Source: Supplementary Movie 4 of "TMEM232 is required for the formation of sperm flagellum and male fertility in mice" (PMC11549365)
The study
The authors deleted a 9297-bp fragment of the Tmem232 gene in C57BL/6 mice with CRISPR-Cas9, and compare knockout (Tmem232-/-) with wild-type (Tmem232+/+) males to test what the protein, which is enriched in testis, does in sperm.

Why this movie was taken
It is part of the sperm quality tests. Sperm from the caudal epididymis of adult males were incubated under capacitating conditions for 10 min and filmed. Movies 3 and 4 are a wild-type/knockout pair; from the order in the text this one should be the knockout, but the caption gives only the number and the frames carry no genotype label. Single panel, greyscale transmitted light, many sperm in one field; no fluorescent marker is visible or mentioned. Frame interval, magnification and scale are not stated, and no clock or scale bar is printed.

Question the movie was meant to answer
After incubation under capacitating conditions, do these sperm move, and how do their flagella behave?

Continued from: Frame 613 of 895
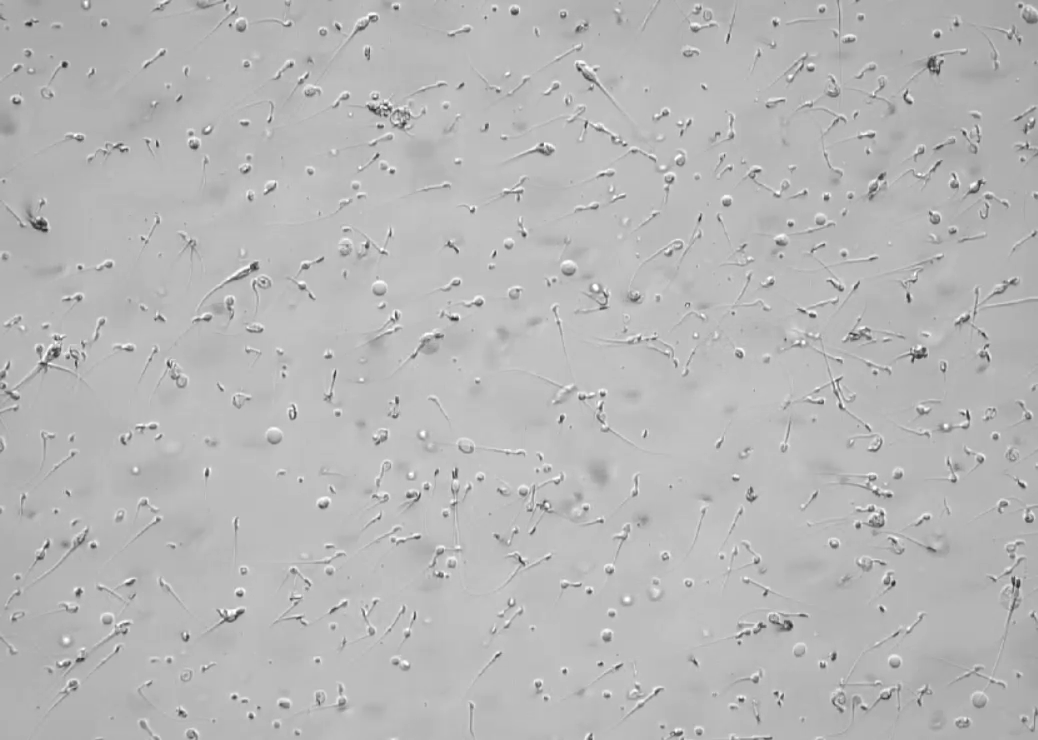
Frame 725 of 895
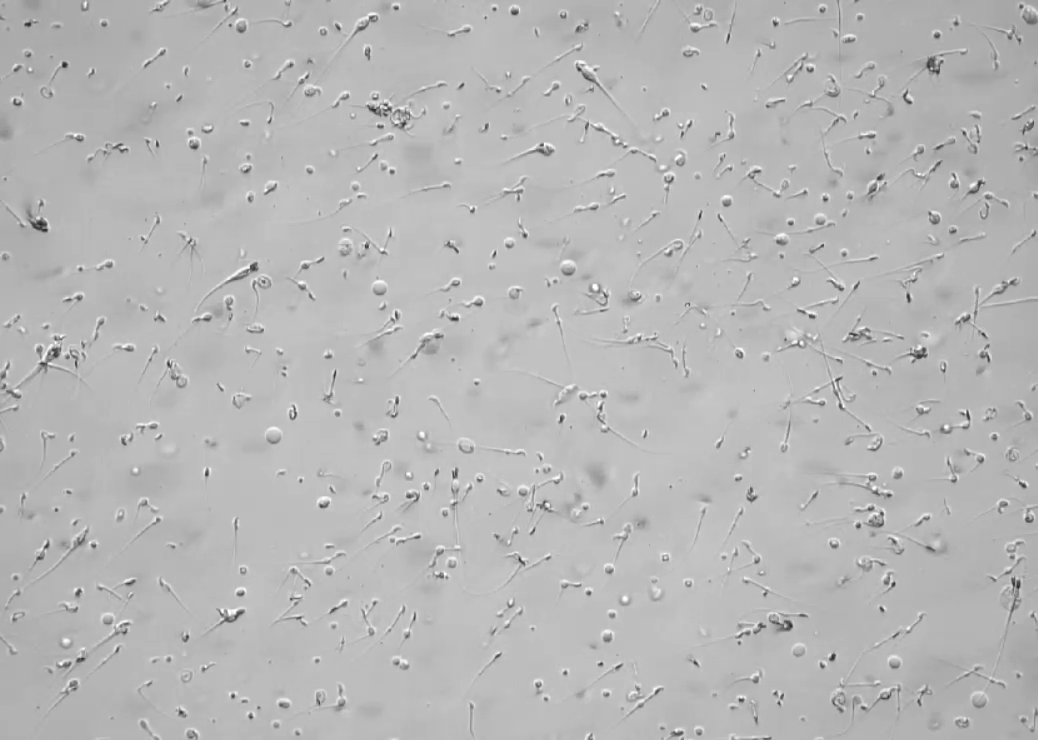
The tethered sperm near the centre is still beating. Its flagellum, already steep, turns slowly on in the same direction as before until it has just passed vertical, and on top of this it repeatedly whips back toward its earlier slope and recovers within a few frames (for example around frames 673, 687 and 693). The anchored end stays put. The slow turn alone could come from drag or a passive pivot, but the quick strokes need force from the axoneme, which bends this cell without propelling it.

To its upper right, a cell with a rounded, folded front and a thin tail shifts a short distance along an arc and turns as it goes, while the sperm around it stay fixed. Its tail, which becomes visible trailing behind, shows that it is a sperm rather than a free droplet; weak motility or slow fluid motion could be moving it. Beside the bright clumped body, one cell shifts between oblique and flatter postures, so it may also retain weak flexing.

Elsewhere kinks, coils and straight tails are unchanged. There is still no new progressive or clearly hyperactivated swimmer, which fits a lasting failure of propulsion, although death of individual cells remains possible.

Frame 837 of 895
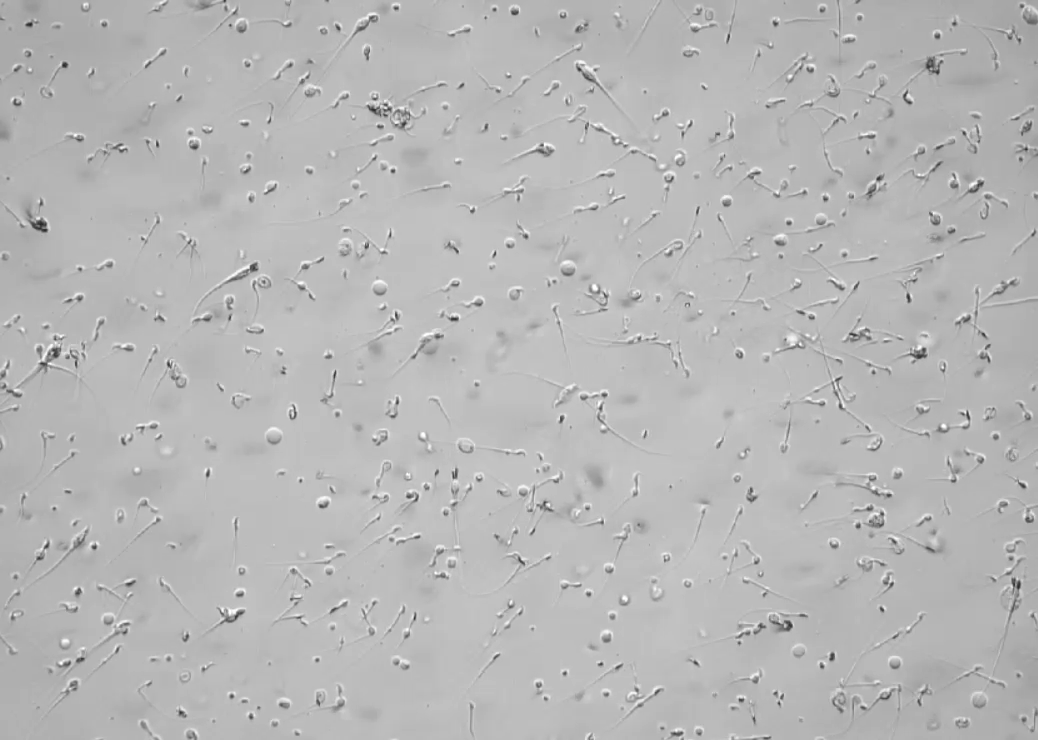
The sperm remain almost uniformly immotile. Kinked, hairpinned, coiled and straight flagella to the right of centre keep both position and shape, including the long-tailed cells crossing one another there.

The tethered sperm still strokes. Its flagellum stands just past vertical for the first part of the interval, then swings repeatedly to the other side and back between about frames 785 and 825, its midpiece tilting clearly each way while the head stays anchored. Near the end it settles leaning toward the neighbouring row of sperm. Dynein-driven bending is therefore intermittent but not yet lost.

Just beyond the reach of its midpiece, a hooked sperm and a small free body, probably a droplet, creep slowly in the same direction, while a dark round body beside them holds still. The hooked cell is evidently held only loosely; weak fluid motion, or stirring by the tethered cell's tail, could move both. Any posture change in the cell beside the bright clumped body is slight.

There is no new progressive swimmer or clearly hyperactivated cell. Because straight tails stay as still as folded ones, the failure cannot be explained by folding alone; impaired axonemal force and cell death remain unresolved.

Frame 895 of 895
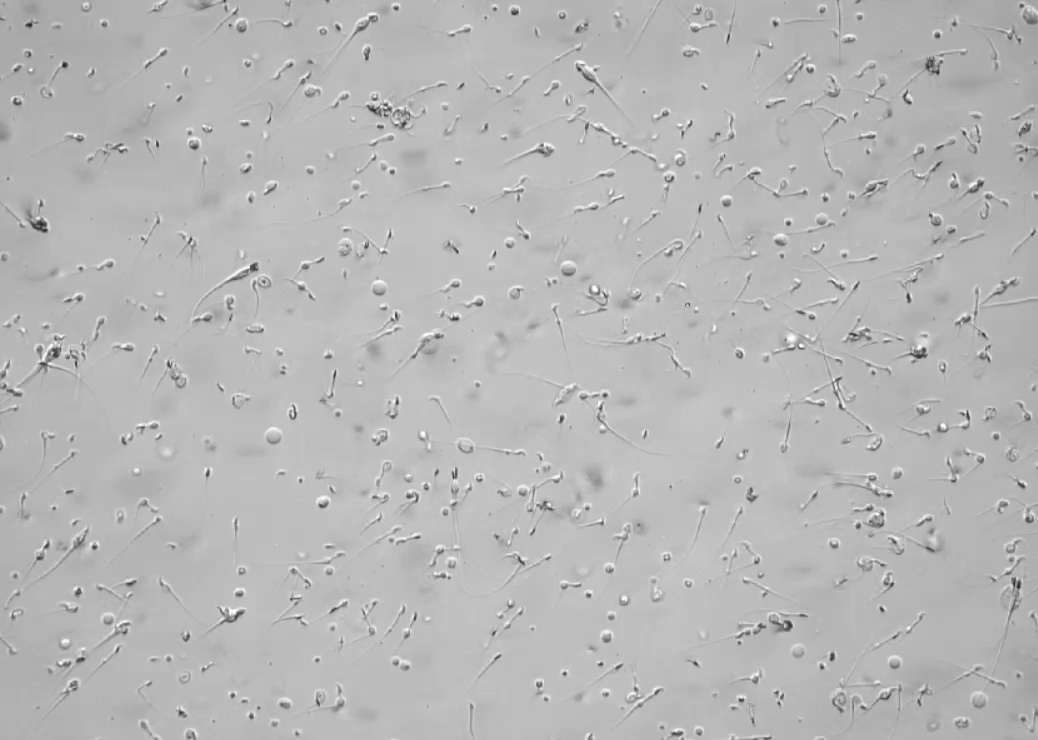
The sperm end the movie as they began, almost all immotile: kinked, coiled and straight flagella alike hold their shapes and positions.

The tethered sperm makes its last clear strokes early in the interval. Its flagellum stands upright around frames 849 to 853, drops back against the neighbouring row of sperm, rises once more around 861, and then stays lying along that row to the end. It may be caught there, pausing or running down. The hooked sperm beyond it shifts abruptly as the tethered tail stands up, and keeps its hook; the timing suggests that the tail struck or dragged it, so this is probably passive movement. Small blurred bodies still drift at other depths.

No new swimmer appears. Over the whole movie, then, one sperm swam right through the field and another beat while tethered, so a few axonemes retain real force, while the population fails to propel itself. If these are knockout cells, that fits a variable defect of flagellar assembly and cytoplasm removal: in an earlier Tmem232 knockout, about 8% of sperm were motile against 82% in wild type [PMC10296807]. This movie alone cannot separate that from poor viability.

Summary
A mouse sperm swims when axonemal dyneins slide microtubule doublets and a bend travels down the flagellum. In capacitating medium, bicarbonate and cAMP normally quicken this beat, and calcium entry through CatSper later deepens it. The frame interval is unknown, so times are frame numbers. From frame 1, many flagella were kinked, hairpinned or coiled, often near the head. Most cells, including straight-tailed ones, kept their shape and position to frame 895. Two cells were clear exceptions. One sperm entered at the top edge around frame 147, swam through the whole field with deep alternating midpiece bends, slowed only where it met other cells (for example 229–251), and left at the bottom around 437, after about eight visible sperm lengths. A sperm tethered by its head near the centre flicked its flagellum throughout, while its average direction turned slowly from downward, through level near 475, to upright by 725; its last clear strokes came around 861. Still cells that the swimmer struck turned and stayed turned, without starting to beat. Later frames brought no second swimmer and no clear hyperactivation.

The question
The movie answers largely. Almost none of these sperm progress: frames 1, 249, 475, 613 and 895 show the same cells in the same places with the same bends. Their flagella are mostly still, either fixed in deformities or straight but inactive. Motility is severely reduced rather than absent, because the swimmer (147–437) and the tethered cell (to about 861) have working axonemes. In Movie 3, presumably the wild-type partner, sperm swim and bend across the field: only about a fifth of the area occupied by cells is still occupied ten frames later, against about 96% here, although frame intervals may differ. The contrast fits loss of TMEM232; an earlier Tmem232 knockout had about 8% motile sperm against 82% in wild type, with axonemal defects [PMC10296807]. Genotype is unlabelled and viability untested here, and very fine twitching could be missed.

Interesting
Many free round bodies accompany the sperm, and some flagella carry swellings near the head (frame 1). Retained cytoplasm is likely for the swellings, because Tmem232-null sperm keep large cytoplasmic vesicles on the midpiece [PMC10296807]; the free bodies could be droplets, detached heads or germ cells. The swimmer also carries a small swelling at the end of its midpiece, so a swelling alone need not stop a sperm. DNA, acrosome and mitochondrial stains with electron microscopy could identify them.

Some profiles look like several tails leaving one body, notably in the left-hand bundle, which persists to frame 895. They could be sperm that failed to separate from shared cytoplasm, or agglutinated cells. Bundled sperm and several flagella inside one membrane were reported in that knockout [PMC10296807], which favours the first, but I cannot tell them apart here. Membrane and tubulin staining, gentle dispersal and testis sections would test this.

Between frames 1 and 895 the tethered sperm's flagellum turns through about 250 degrees in one direction, while its quick flicks go the other way. I am confident of both movements. An asymmetric beat about a fixed head could explain them, but that is a guess. High-speed imaging with a viability dye, and ATP reactivation of demembranated sperm, would help.

